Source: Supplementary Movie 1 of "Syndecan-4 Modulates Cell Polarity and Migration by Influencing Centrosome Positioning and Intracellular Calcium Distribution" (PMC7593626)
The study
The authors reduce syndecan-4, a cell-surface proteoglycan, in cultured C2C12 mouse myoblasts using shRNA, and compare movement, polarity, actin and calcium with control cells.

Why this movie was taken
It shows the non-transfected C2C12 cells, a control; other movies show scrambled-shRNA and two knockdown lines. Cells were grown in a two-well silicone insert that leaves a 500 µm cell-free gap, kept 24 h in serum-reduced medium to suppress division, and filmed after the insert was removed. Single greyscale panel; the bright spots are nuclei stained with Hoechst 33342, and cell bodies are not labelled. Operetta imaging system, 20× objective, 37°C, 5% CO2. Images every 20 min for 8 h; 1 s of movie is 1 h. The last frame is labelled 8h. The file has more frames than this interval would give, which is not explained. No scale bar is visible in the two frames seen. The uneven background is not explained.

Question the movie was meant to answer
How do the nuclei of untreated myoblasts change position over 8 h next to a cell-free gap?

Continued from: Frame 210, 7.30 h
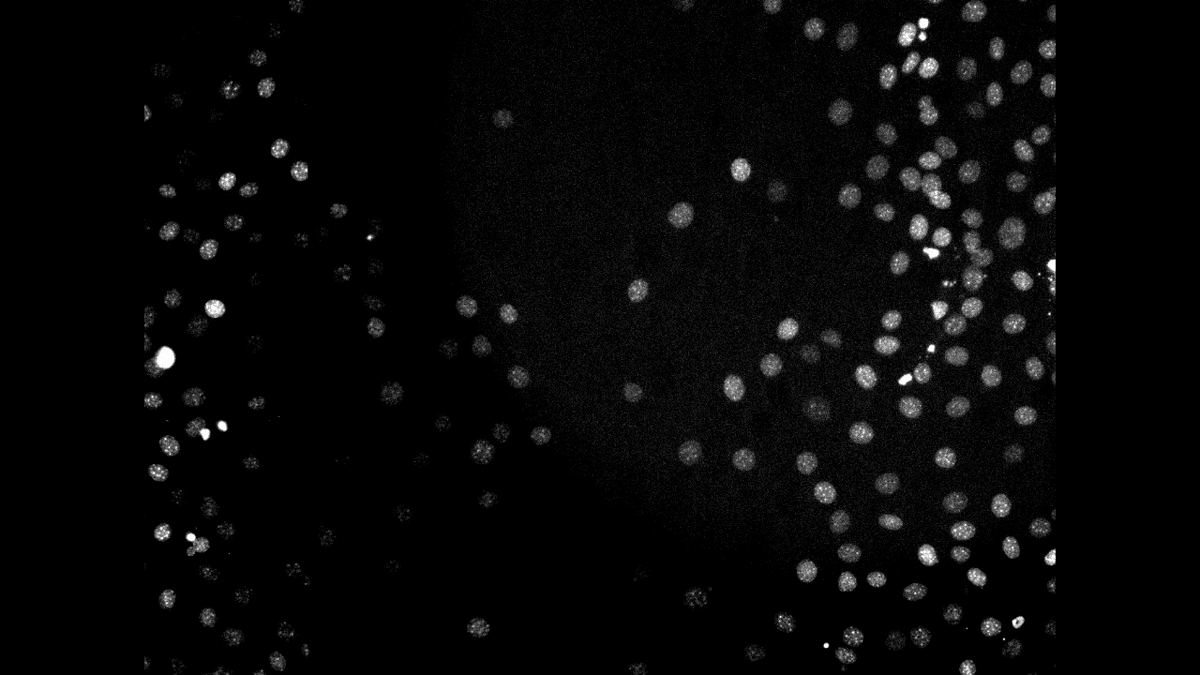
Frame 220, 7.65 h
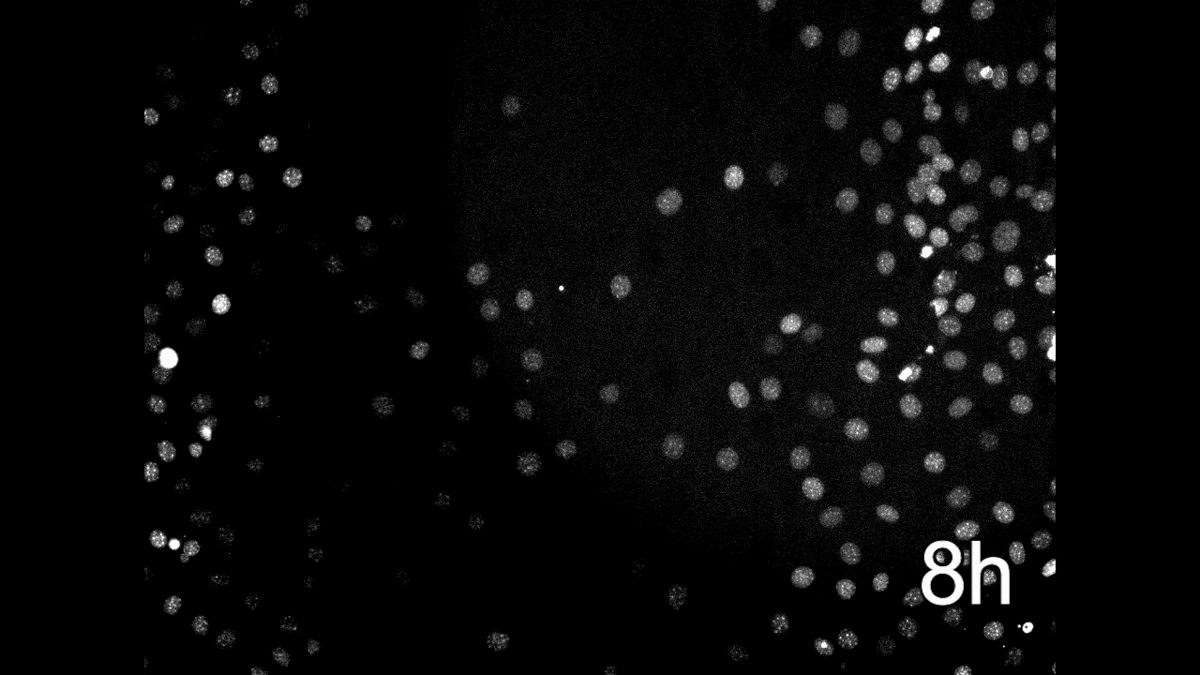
The myoblasts are still migrating as the recording nears its end, and the gap remains open. Over two new exposures separated by a hold, two cells near the edge of the sparser front advance about two nuclear lengths each, while another moves mostly along the edge; leaders opposite gain up to one length. The closest opposing nuclei are now about three lengths apart, against roughly five to fifteen elsewhere. This baseline is therefore steady but loosely coordinated migration, probably driven by protrusions and contractility that remain unlabelled.

A tiny bright speck crosses part of the gap in two similar steps, each over four nuclear lengths. That is much faster than any nucleus, suggesting drifting debris.

The ring shrinks into a brighter compact body with a small hole, now favouring apoptosis over mitosis. The small round bright body in the sparser sheet keeps its size and brightness for about an hour, without splitting, which also suggests pyknosis. Behind the sparser front, the two chromosome sets swell and dim as daughters would: one is now a small nucleus, while the other lies over a larger neighbour, so their brightness adds and the pair looks mismatched.

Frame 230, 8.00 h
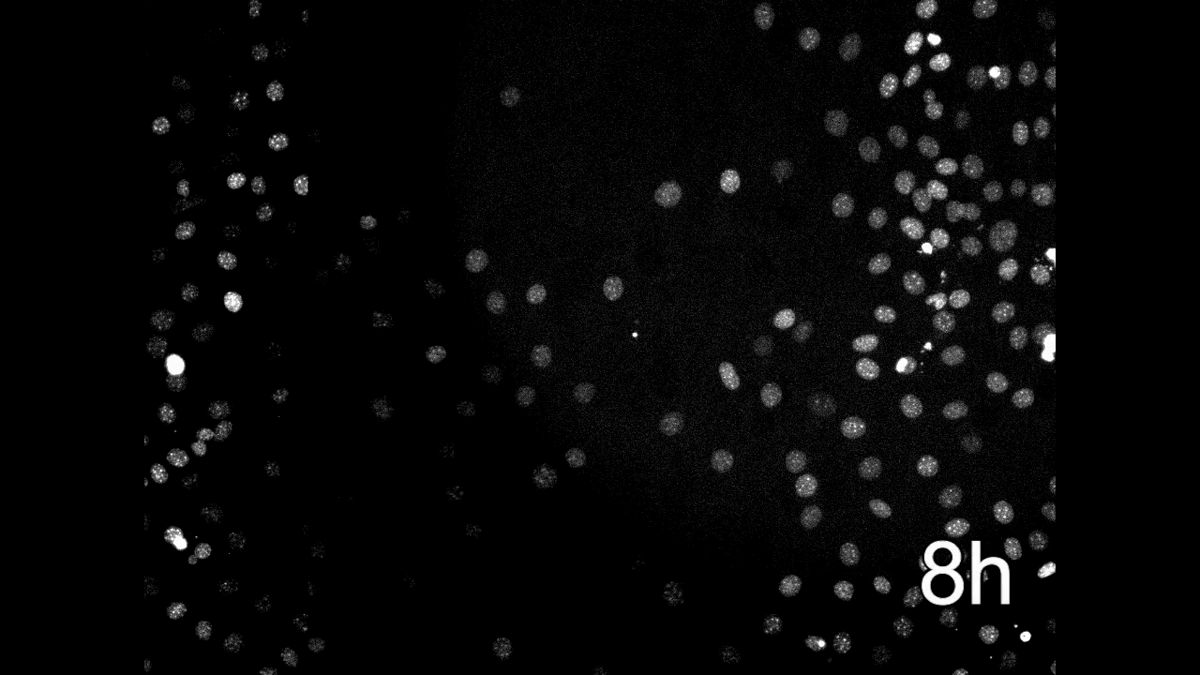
The myoblasts end the recording still migrating, in one new exposure after a hold. One leader from the denser front covers about one nuclear length, bringing the closest opposing nuclei to between two and three lengths apart, while other leaders move less or along the edge. The sparser front also advances, although a similar shift far behind it may include drift. The gap remains wide elsewhere, so the baseline is uneven, individually steered closure without full contact of the fronts.

In the denser sheet, a clump of overlapping nuclei spreads into separate ones, so crowding there is fluid. An intact nucleus moves over one length off the apoptotic-looking debris, leaving fragments, while the angular bright body becomes ragged, favouring chromatin breakdown. The ring has lost its hole, in keeping with pyknosis.

Behind the sparser front, the bright overlapped body has moved off its larger neighbour, and two small nuclei of similar size and Hoechst signal lie side by side. They are most likely the decondensed daughters of the large nucleus that divided there, so division is still adding nuclei late in the recording.

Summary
These C2C12 myoblasts close a cell-free gap by loosely coordinated migration from both sides. Open space on one side probably polarises edge cells: Rac-driven lamellipodia and new adhesions pull forward, and actomyosin brings up the nucleus. Hoechst shows only that last step.

At 0 h the closest opposing nuclei were over twenty-five nuclear lengths apart. By 0.66 h edge nuclei were moving ahead, and by 1.36 h both fronts were clearly converging. The closest separation was about fifteen lengths at 4.16 h, eight at 6.25 h and two to three at 8 h, although much of the gap stayed wider. Leaders advanced as single cells or small groups while followers caught up, and some nuclei travelled along the edge, stalled or fell back. The fronts therefore spread out instead of moving as a block. Nuclear signal fades over the movie and many dim nuclei fall below the display floor on the darker side, so thinning of that sheet is partly apparent.

Most nuclei stayed in interphase. Several probably divided, from the first hour (0–0.66 h) to the last (6.95–8.00 h), and others fragmented or condensed, most likely by apoptosis. Apparent pauses at captions were held exposures.

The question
Untreated myoblast nuclei move into the gap from both sides throughout the 8 h. Tracked nuclei that began at the edge made a median net gain of about eleven nuclear lengths on the sparser side and seven on the denser side, against two to five for those starting behind, with variable paths and pauses; the edge groups are small. Opposing movement rules out stage drift as the cause of closure. The movie answers this clearly in qualitative terms, as 0, 1.71, 4.16, 6.25 and 8.00 h show. It answers only partly in numbers: drift between exposures, dimming nuclei and no visible scale bar mean speed and directionality need carefully tracked, drift-corrected nuclei. It does not show full closure. Because this is only the control, it cannot reveal what syndecan-4 does, and Hoechst shows no protrusions, adhesions, actin or calcium.

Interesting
Leadership is temporary. Followers overtook stalled leaders (3.81 h), and a lagging bright edge nucleus later advanced (4.51 h). Each cell may repolarise repeatedly, with weak neighbour coupling. I am fairly sure of the overtaking but not of its cause. Track every nucleus alongside a membrane or Rac reporter, and block cell contacts with N- or M-cadherin inhibition.

Some myoblasts divide despite serum reduction. Parallel bright bars became small, dim nuclei (5.48–5.90 h), and a large nucleus gave two bodies whose combined Hoechst signal roughly matched its own and which became two similar small nuclei (6.95–8.00 h). Confidence is fairly high for these, though 20 min sampling misses steps. Histone-reporter imaging every few minutes, EdU labelling and a mitotic inhibitor would show how much division adds to closure.

Fragmented chromatin persists and deforms among moving cells: a beaded thread (2.76 h) became rounded beads (3.81 h), then teardrops (4.51 h). Apoptosis is likely; neighbours may drag or engulf the pieces. Hoechst phototoxicity or serum reduction could contribute. Test with a caspase-3/7 reporter, a membrane label and unilluminated controls.

